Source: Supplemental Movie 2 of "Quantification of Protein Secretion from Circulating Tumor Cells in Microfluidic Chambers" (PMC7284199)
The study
The authors build a two-layer PDMS microfluidic chip with 1152 trapping units, meant to sort circulating tumor cells from whole blood by size and then measure surface markers and secreted G-CSF. In tests, human donor blood is spiked with breast cancer cell lines (MCF-7, SK-BR-3, MDA-MB-231 LM2) or tumor cells from LM2 mouse xenografts.

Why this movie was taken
It belongs to the tests of the chip with whole blood. One small region of the chip is seen in a single panel: brightfield in grey with a fluorescence overlay in blue. The caption does not say what the blue reports; in these tests spiked cells carry calcein AM or GFP, while NucBlue marks nuclei in other experiments. Which cell type, flow rate and trap height were used is also not stated. The printed clock runs from 0 to 60 min over 31 frames, about 2 min apart if evenly spaced. Scale bar 100 µm.

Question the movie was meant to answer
How do blood cells and any labelled cell behave at and around the trapping sites while blood is in the chip?

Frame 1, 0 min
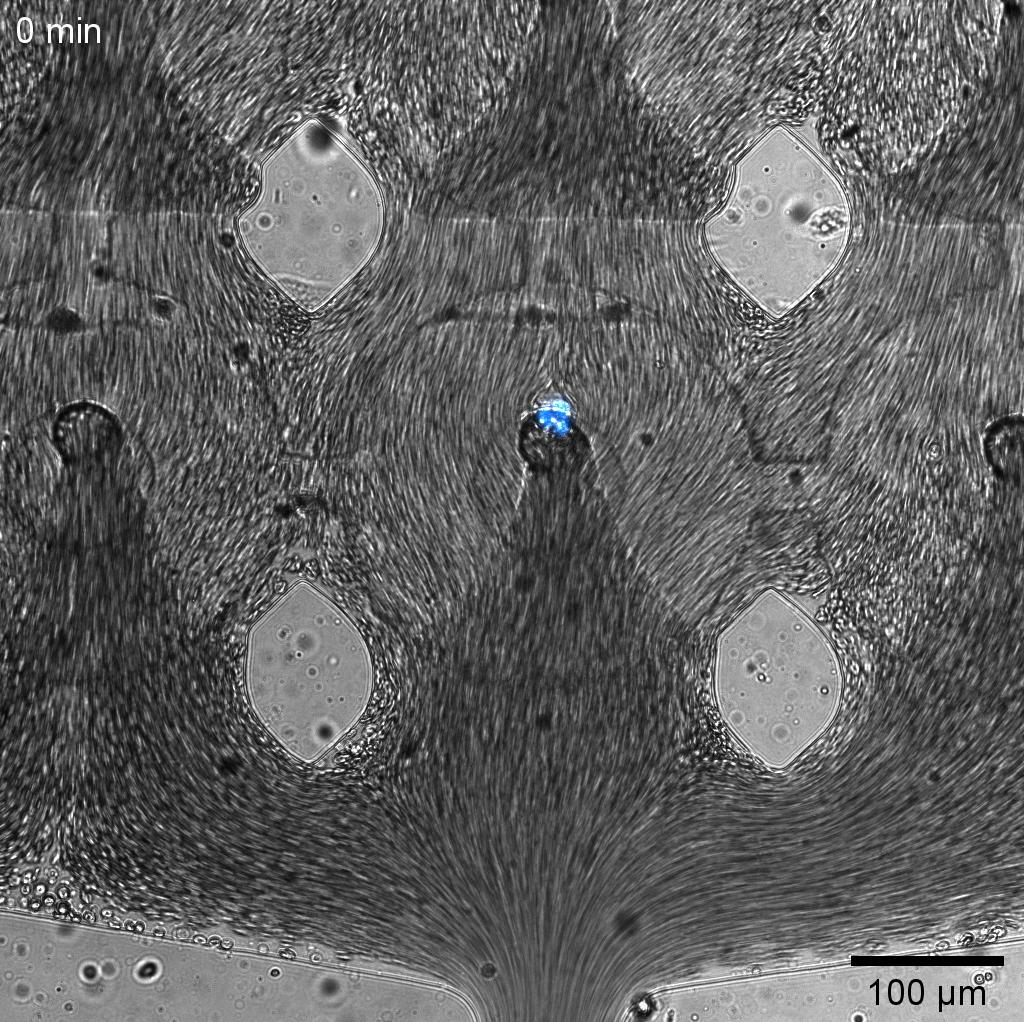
Whole blood is flowing through the chip with one labelled cell already held at a trap. Red cells, the vast majority of blood cells, are small, flexible discs of about 8 µm that can fold through narrow gaps. Carcinoma cells are usually larger and stiffer because of their nucleus, so a suitable gap should retain them while red cells slip by. White cells are the harder case, since the largest approach tumour cell size. The hour ahead tests whether capture holds under this dense traffic without the trap clogging.

Most red cells are smeared into streaks, showing that they move during the exposure. The streaks crowd together in the narrow neck, where the same volume must move faster, and fan out into the darker, probably deeper funnels that taper to the traps. Streaks alone give no direction. In the same study's Supplemental Movie 3, however, red cells and a labelled cell travel from a funnel's wide base to its tip, where the cell stops, so flow here probably runs from the neck through the funnel and over the trap rim. The labelled cell fits that: about three-quarters of its signal lies inside the funnel tip and the rest bulges some 8 µm past the rim, as if pressed into the gap from the funnel side. At the pillar tips and along the chamber wall, red cells stay individually resolved, so flow there is slow or stalled.

The labelled signal spans roughly 25 µm, several times a red cell's width, which fits a spiked tumour cell. It could be a cytoplasmic or a nuclear label, so it does not prove identity or viability. The neighbouring traps hold no labelled cell.

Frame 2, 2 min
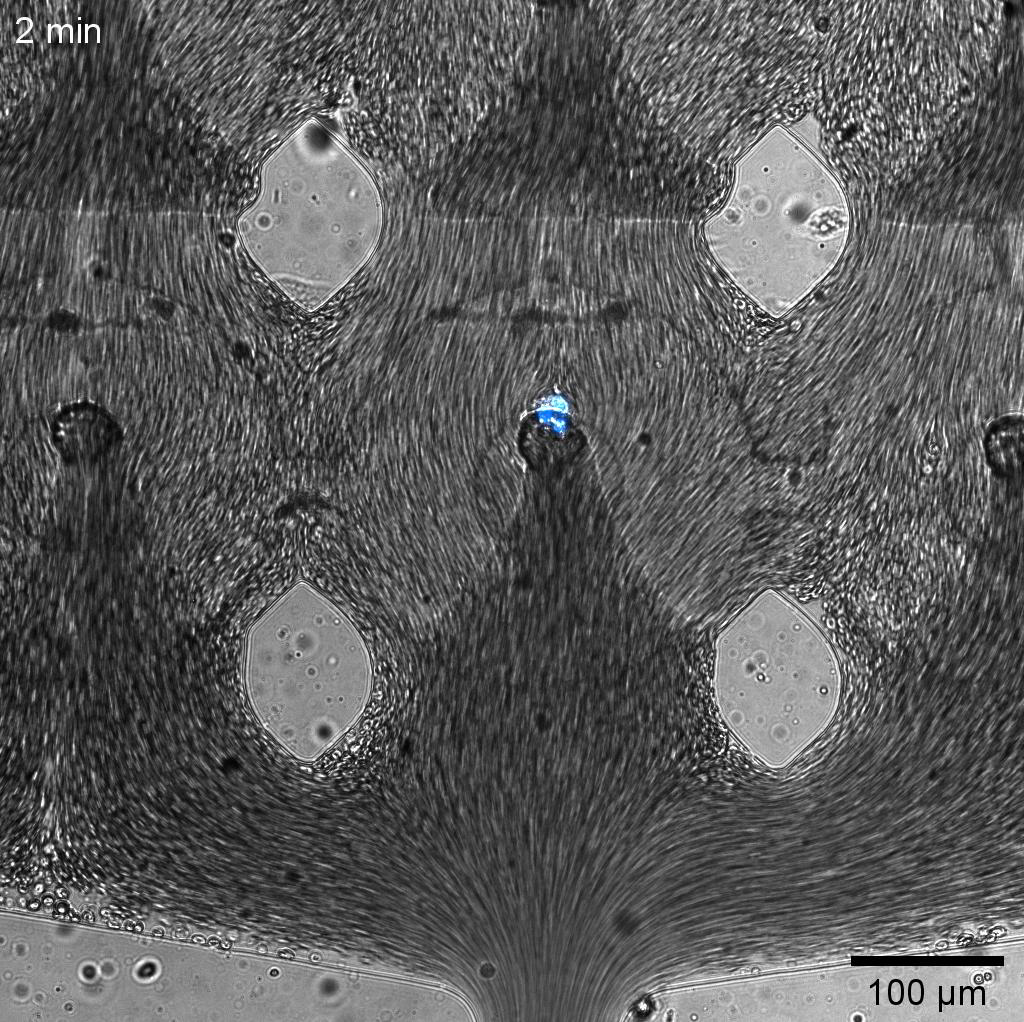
The trap keeps its labelled cell while red cells keep streaming past, but the cell is creeping into the gap. The share of its signal inside the funnel tip has fallen from about 74% to 63%, and the bulge beyond the rim has grown from about 8 to 10 µm. Pressure across the partly plugged gap probably extrudes the soft leading part first, while the bulkier remainder is still held.

Red cells split around the held cell and rejoin beyond its protruding front, whereas at the empty neighbouring trap their streaks run nearly straight out of the funnel and over the rim. The captured cell therefore probably plugs much of its own gap and diverts traffic around it, which should also lower the chance of a second cell entering.

The labelled signal continues across the trap's rim, with a growing lobe downstream and a larger part still inside. One cell squeezed partly under the rim would look like this, but two touching cells could too. Red cells still linger at the pillar tips without obviously building up, as expected of slow-flow pockets.

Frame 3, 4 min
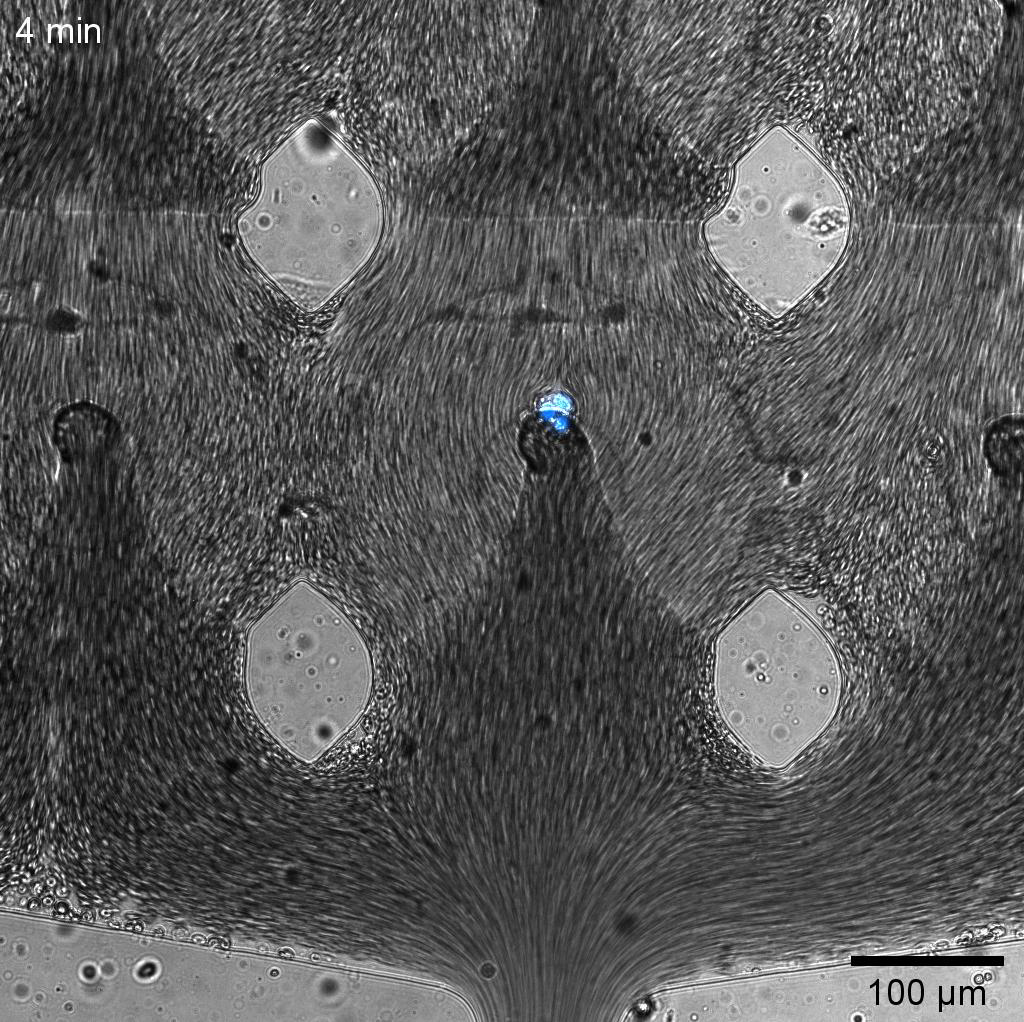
The labelled cell is still caught but is being drawn further through the gap and changing shape as it goes. Its part beyond the rim has become a rounded front that now holds over 40% of the labelled area, and the part left in the funnel tip reaches slightly less deep and has split into two patches. Drag and the pressure drop across the gap probably push soft material through ahead of stiffer parts such as a nucleus. Two cells shifting against each other, or a change in focus, could add to the split, and nothing requires active movement.

Red cells bend closely around the rounded front and rejoin beyond it, consistent with the held cell obstructing its gap. Those below the upper pillar's tip remain slow and mostly resolved, without clear accumulation. The neighbouring traps still hold no labelled cell, and red cells keep streaming out over their rims.

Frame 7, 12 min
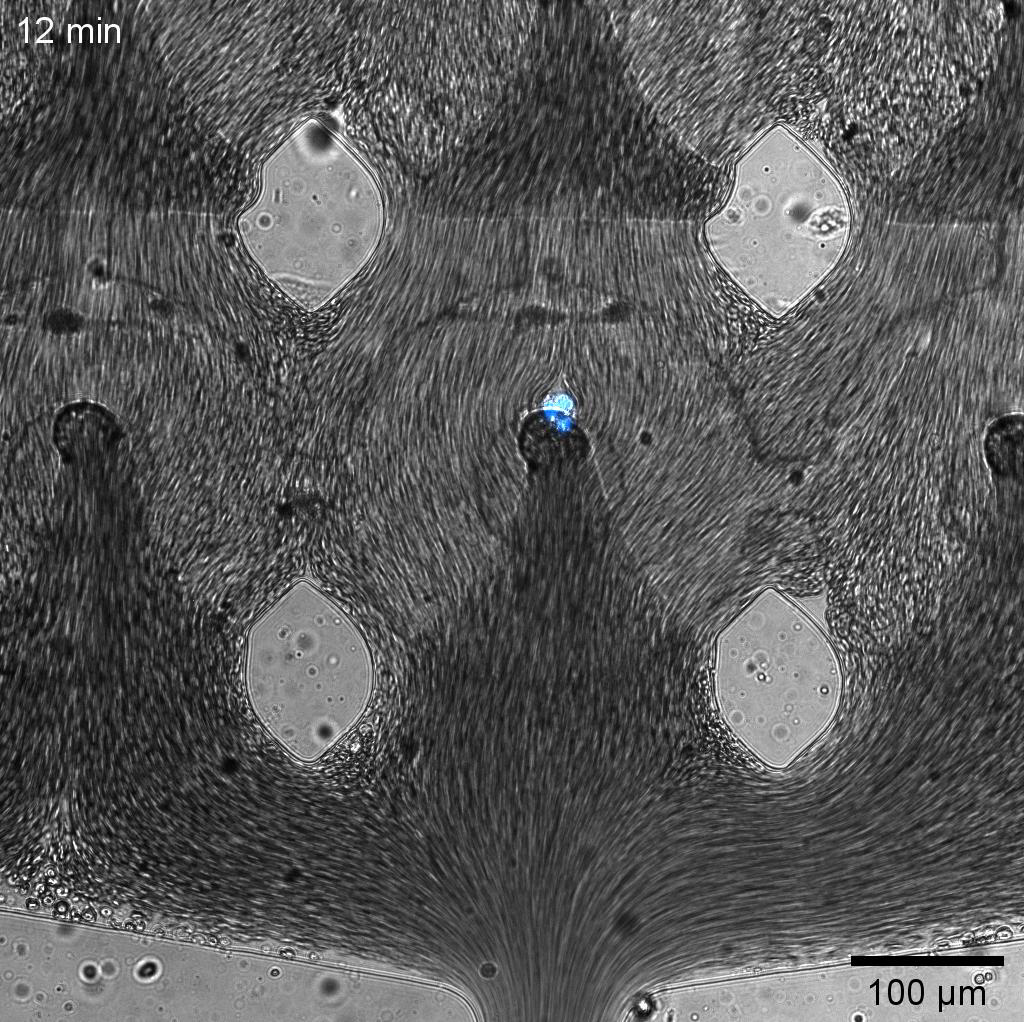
The trap still holds its labelled cell 12 minutes into the run, and the early creep through the gap has stalled. About 58% of the labelled area remains inside the funnel tip, close to the value at 4 minutes, and the bulge beyond the rim is still about 11 µm. The cell has shifted only 2–3 µm toward one flank. A stiffer part, perhaps a nucleus, or a second cell may now be resting against the rim and resisting the pressure.

Red cells rejoin at a sharper point beyond the captured cell, leaving a thin wedge with few red cells on its downstream side. This is probably sheltered plasma behind the obstacle; unlabelled platelets or fibrin could add to it, but brightfield cannot identify them.

The clear patches on the downstream flanks of the right-hand pillars are still there, as at the start, with red cells slipping in and out. Sheltered plasma is the simplest reading. Red cells still stream through the neighbouring traps, so nothing suggests wider clogging.

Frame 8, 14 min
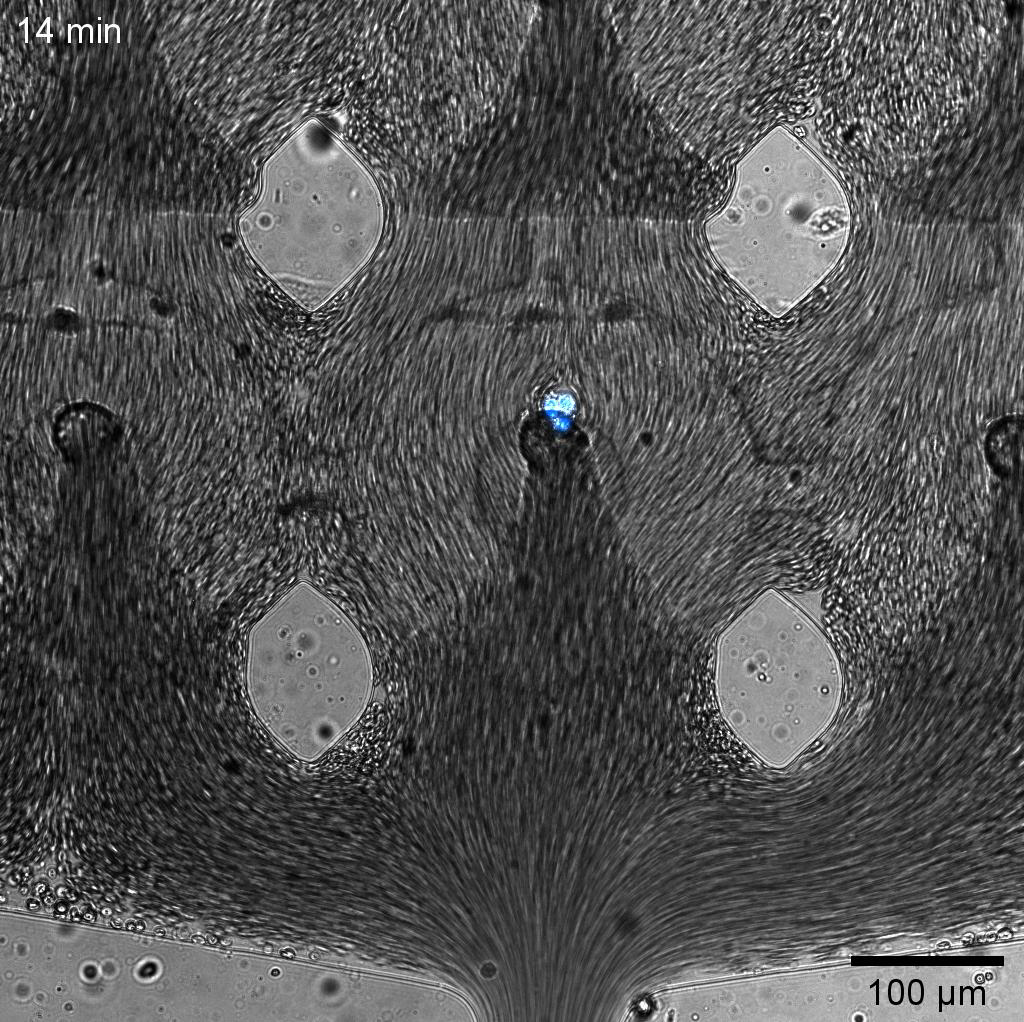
The labelled cell stays caught at the rim, held about as far through the gap as two minutes earlier. The part beyond the rim shows two rounded domains side by side, while the part inside the funnel tip still has two patches. These could be lobes of one compressed cell, or two cells pressed together; the label cannot decide.

The clear wedge beyond the cell has gone, and red cells now curve closely around its blunt front, a few of them resolved singly. This weakens my earlier suggestion of platelets or fibrin there, because an anchored deposit should persist, although a loose one could have washed off. Red-cell streaks beside the trap keep their usual length, so a change in flow speed is not needed to explain it.

The clear patches beside two right-hand pillars persist, and the upper one holds a single cell inside. Sheltered plasma or slow platelet adhesion would both fit. Red cells still stream past the neighbouring traps, so the array remains open.

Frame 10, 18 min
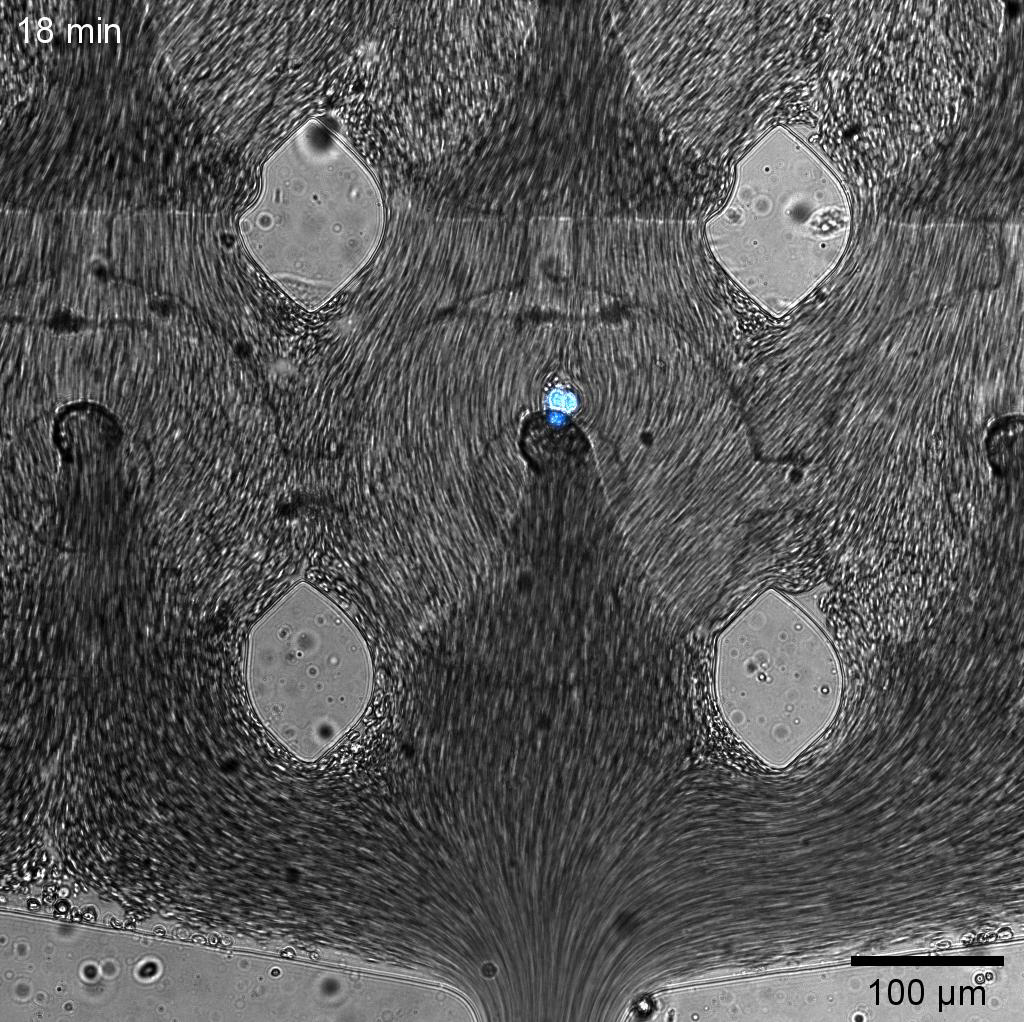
The labelled object has taken a clear step through the gap since 14 minutes. The share of its labelled area still inside the funnel tip has dropped from about 56% to 39%, and its front now stands about 14 µm beyond the rim. Two rounded domains, each about 11–12 µm, sit side by side on the downstream side with a distinct boundary, while the two patches inside the trap have become one shallower lobe. One lobe, or one cell of a small cluster, has probably just slipped under the rim. Two or three adhering tumour cells would fit, as would one cell with a lobed nucleus or blebs. Pressure across the gap is enough to explain it; nothing requires active crawling.

A few refractile bodies, about 3 µm across, now stand out on the downstream face. Their rise with the advance would suit blebs at the leading edge; platelets or red cells sheltered in the wake would fit too, and they need to persist before I read them as deposit.

Beside the upper right-hand pillar, red cells have refilled much of the clear patch, which favours sheltered plasma over platelet adhesion there; the lower patch remains. Red cells still stream through the neighbouring traps.

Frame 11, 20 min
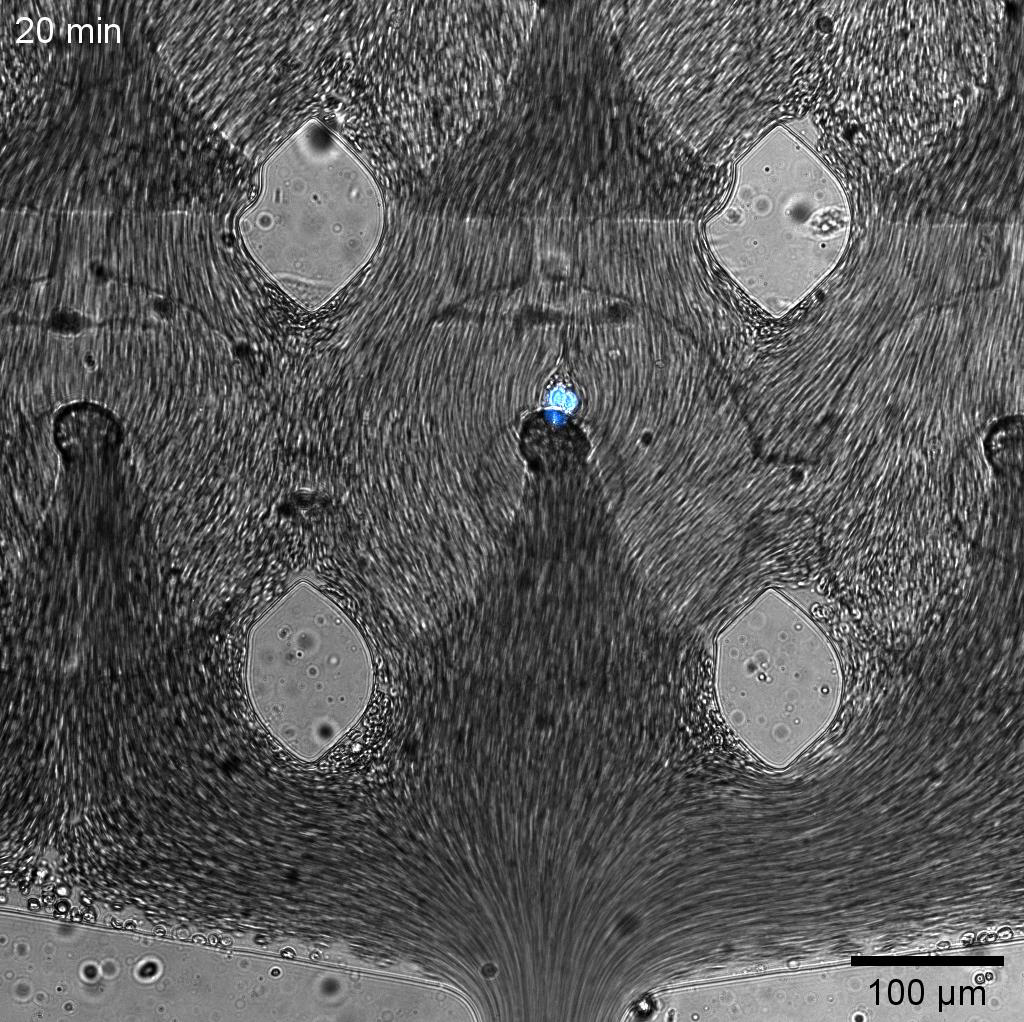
The refractile bodies on the captured object have persisted and look more numerous, so they are probably held there and not just passing through. They form a small cap on its downstream face, and red cells rejoin at a sharp point roughly 15 µm beyond the labelled front. Blebs pushed out at the leading edge would fit, as would platelets or a few red cells sheltered in the wake. In other devices, tumour cells squeezed through narrow bifurcations shed fragments of about 1–11 µm (PMC11042361), so extruded cell material is possible too. The wedge has vanished once before, and the streaks show no clear change in flow speed to explain its return.

The labelled object keeps its two domains beyond the rim and one lobe inside, about 1 µm shallower than at 18 minutes. After the last step it is advancing only slightly.

At the tip of the upper right-hand pillar, the clear patch has opened again after red cells refilled it. That coming and going favours sheltered plasma over firm adhesion. Red cells still stream through the neighbouring traps.

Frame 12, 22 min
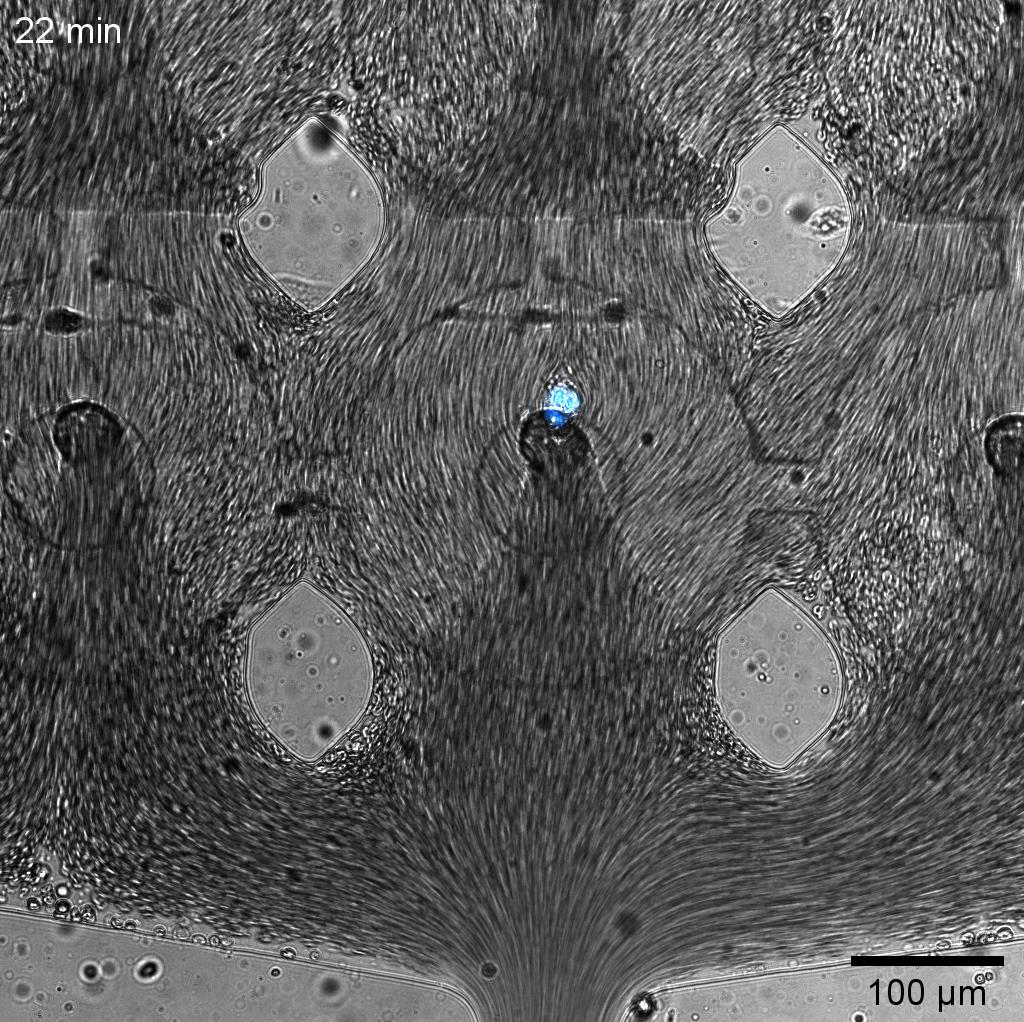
The refractile bodies have now stayed on the downstream face of the captured object for about four minutes, so attachment or stable trapping is more likely than chance passage. The cap has not clearly grown, though. Surface blebs, slow platelet adhesion and red cells sheltered in the wake all remain possible.

Red cells now close behind the object around a blunter, shorter wedge, although streaks nearby keep their usual length. The wedge therefore probably depends on a loose tail of material or plasma beyond the cap that simply comes and goes.

The labelled object keeps its width and its single lobe inside the trap; the advance has paused, with a little over a third of the labelled area still on the funnel side. The boundary between its two outer domains is less distinct, but a slight focus change could blur it, so this is not evidence of fusion or against a cluster.

Plasma still fills the clear patch at the upper right-hand pillar's tip, and the neighbouring traps remain open.

